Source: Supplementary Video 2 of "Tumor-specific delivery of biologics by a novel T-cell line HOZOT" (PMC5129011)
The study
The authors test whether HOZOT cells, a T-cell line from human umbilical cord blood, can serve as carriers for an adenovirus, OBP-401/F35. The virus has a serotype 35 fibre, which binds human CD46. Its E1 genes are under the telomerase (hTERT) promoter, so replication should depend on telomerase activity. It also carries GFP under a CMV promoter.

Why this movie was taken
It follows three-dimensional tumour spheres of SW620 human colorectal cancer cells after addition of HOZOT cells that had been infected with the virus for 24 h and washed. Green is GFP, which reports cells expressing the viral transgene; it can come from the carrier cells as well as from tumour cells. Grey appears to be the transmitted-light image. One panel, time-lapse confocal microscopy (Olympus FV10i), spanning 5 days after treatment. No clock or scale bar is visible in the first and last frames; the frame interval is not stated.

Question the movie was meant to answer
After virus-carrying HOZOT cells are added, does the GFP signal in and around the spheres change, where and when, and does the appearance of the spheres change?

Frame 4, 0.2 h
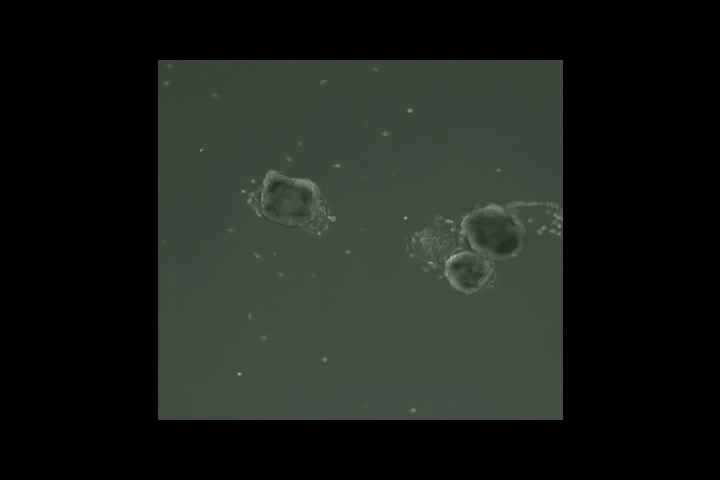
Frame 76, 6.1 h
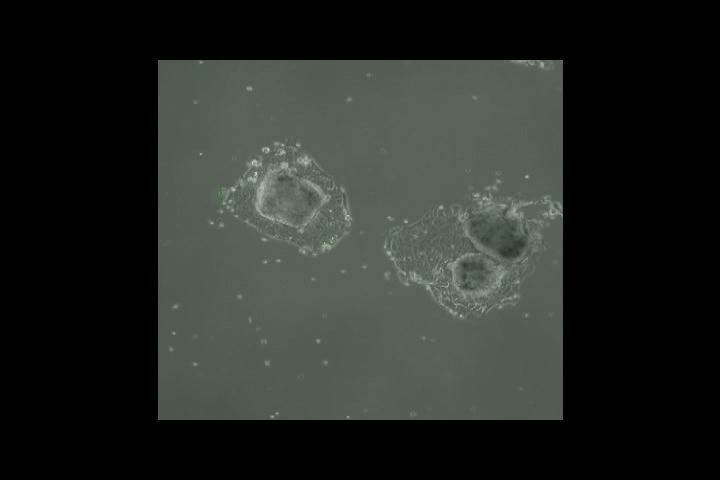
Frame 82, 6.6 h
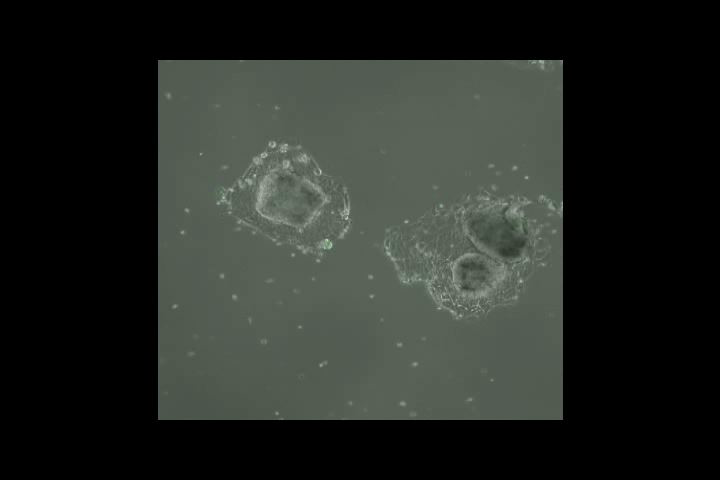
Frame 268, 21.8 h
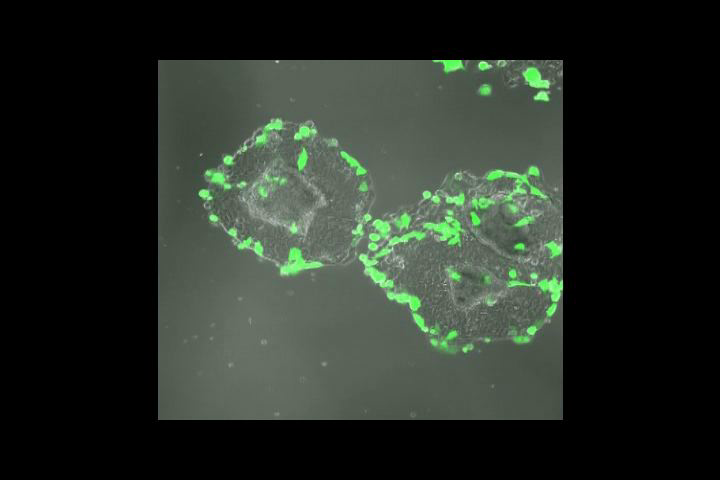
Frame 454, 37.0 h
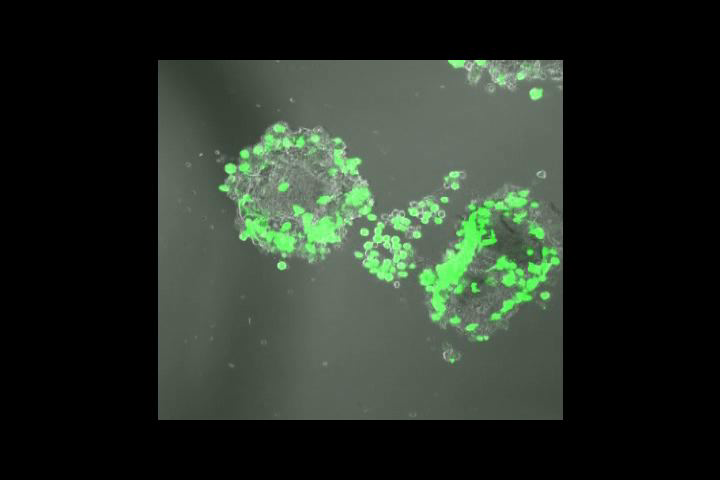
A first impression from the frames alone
GFP stays largely with free-edge cells although the flat interior looks equally exposed to medium. Seen: between about 10 and 27 h positive cells line the outline almost one cell deep, while the broad flat cobbled sheet just inside stays mostly negative. The interior is thin and open to medium from above, so poor diffusion or low oxygen as in a solid sphere is a weak explanation here. Established: CD46 is mainly basolateral in several polarised epithelia, and free edges expose lateral membrane. Inference: junctions may hide the receptor, edge cells may be a more permissive migratory state, carriers may stick only at edges, or infected cells may move to the edge. SW620 is poorly polarised, so the receptor explanation is uncertain.

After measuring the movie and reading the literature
Infected cells line the rim of spreading tumours
In the two tumour colonies measured, virus-driven GFP is denser at the outer rim of the spreading cell sheet than inside it; in one colony the flat interior did not yet exist when the virus carriers were added, and what causes the rim pattern is untested.

What would decide the cause is missing: labelled carriers, receptor staining, free virus on an already flat sheet, and a depth-matched comparison. What follows separates what is seen from what is inferred.

Seen. As tumour spheres flatten into skirts, GFP-positive cells form a border around both measured colonies while much of the sheet inside stays dark. With cores masked, the outer 16 px is greener than the deeper sheet at 14 of 14 colony time points, and random placement of the blobs gives p < 0.05 at 13 of 14. At frame 256 it is 31% against 9% in the lone colony and 36% against 18% in the pair. The rim is not exclusive: the pair has green interior clusters from frame 151, its bias fades, and only 7 of its 15 detected first appearances are near the edge, against 8 of 12 in the lone colony.

The premise that the interior was equally exposed fails in one of two colonies. The lone colony had no flat area deeper than 16 px at the start and 8,371 px at frame 256; the pair already had 873 px.

Inferred. I favour exposure history, at about 40%: cells already outside meet the carriers, and later cells fill in behind them. Optical flow keeps rim points near the rim. Interior traced from early sheet is greener than newer interior in 18 of 20 comparisons, with pair intervals excluding zero in 4 of 4. Yet with the mask left in place, 11 of 20 comparisons go the other way and 4 of 4 pair intervals include zero. Flow undertracks expansion, early sheet probably lies closer to the rim, and the test was post hoc. Rim also exceeds interior within early sheet, so some edge preference may remain.

That remainder could be carrier capture at edges, receptor access or an edge-cell state. Specks are denser at the rim, but their angle predicts GFP in 0 of 24 comparisons. In Video 1 carriers and GFP share a side, although only 2 of 12 comparisons reach p 0.04. CD46 hiding is untested; the paper has only flow cytometry. Outward migration is unlikely in the lone colony but not excluded in the pair.

The paper reports peripheral GFP on the compact sphere, not the skirt. The nearest paper opened shows rim-limited adenovirus in spheroids; edge-biased receptor responses in flat colonies are also known. What is left is a new case of a known kind, from two colonies in one movie.

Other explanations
1. Carriers captured mainly at edges (35% as a substantial contributor; compatible with the lead). For: bright specks are 4.6-5.7 per 1000 px in the outer 5 px against 0-3.2 beyond 16 px, threshold 26; specks line the rim; in Video 1 carriers heap on one side and GFP follows, rho 0.77-0.90. Against: only 2 of 12 of those Video 1 comparisons reach p 0.04, the rest 0.08-0.12; in the main movie 0 of 24 angular comparisons reach p 0.05 (rho -0.41 to 0.36 in size and sign mixed; best p 0.09); edge halo contaminates the speck count.
2. Junction-hidden CD46 exposed at edges (20% as main cause). For: residual rim excess; edge bias from basolateral receptors is known for interferon. Against: no localisation data, only flow cytometry for CD46; interior cells do turn green; the paper claims cell-in-cell delivery, and neutralising antibody did not lower the carrier effect. Untested.
3. More permissive migratory edge cells (20%). Untested.
4. Infected cells moving outward (10%). Against: 6 of 7 early lone foci first appear within 16 px, and advection keeps depth order. But 12 of 27 foci overall, and 8 of 15 in the pair, appear deeper, and single cells were not tracked, so it is not excluded.
5. GFP in carriers (<10% for the large elongated rim cells; early specks may be carriers).
6. Hypoxia or penetration: relevant to the sphere of Video 1, weak for a thin sheet. Mask or threshold artefact: unlikely.

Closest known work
Nearest opened: PMC13194710 (passages): adenovirus-GFP almost only at the spheroid periphery, attributed to hypoxia. Same rim pattern; differs in 3D form, free virus, no spreading sheet.
PMC10912784 (opened, passages): colony-edge epithelial cells respond more to apical interferon because receptors are basolateral; cites work that population context governs virus infectivity. Same flat geometry; interferon, not adenovirus.
PMC3814681 (opened, passages): Ad3 receptor DSG2 trapped in junctions; peripheral infection of spheroids. Different fibre and receptor.
PMC5129011 (opened): the source; peripheral GFP on spheres.
PMC2845650, PMC4344211 (search abstracts only): junctional or basolateral adenovirus receptors.
Left as new: only that carrier-delivered F35 virus gives a rim in a flat spreading sheet, in two colonies of one movie. The searches reach open PMC titles and abstracts only.

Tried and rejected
Angular match of rim specks to later GFP, main movie: 0 of 24 comparisons at p < 0.05; the Video 1 match uses a different detector, so this null is weak. Unadvected old/new mask: against the exposure reading in 11 of 20 comparisons. Birth positions: no clear rim bias in the pair, 7 of 15. First core masks were misplaced, redrawn; a check numbers are not used. Video 1 radial bins include the carrier halo. Not run: depth-matched old/new test, single-cell tracking, bootstrap for the lone colony.

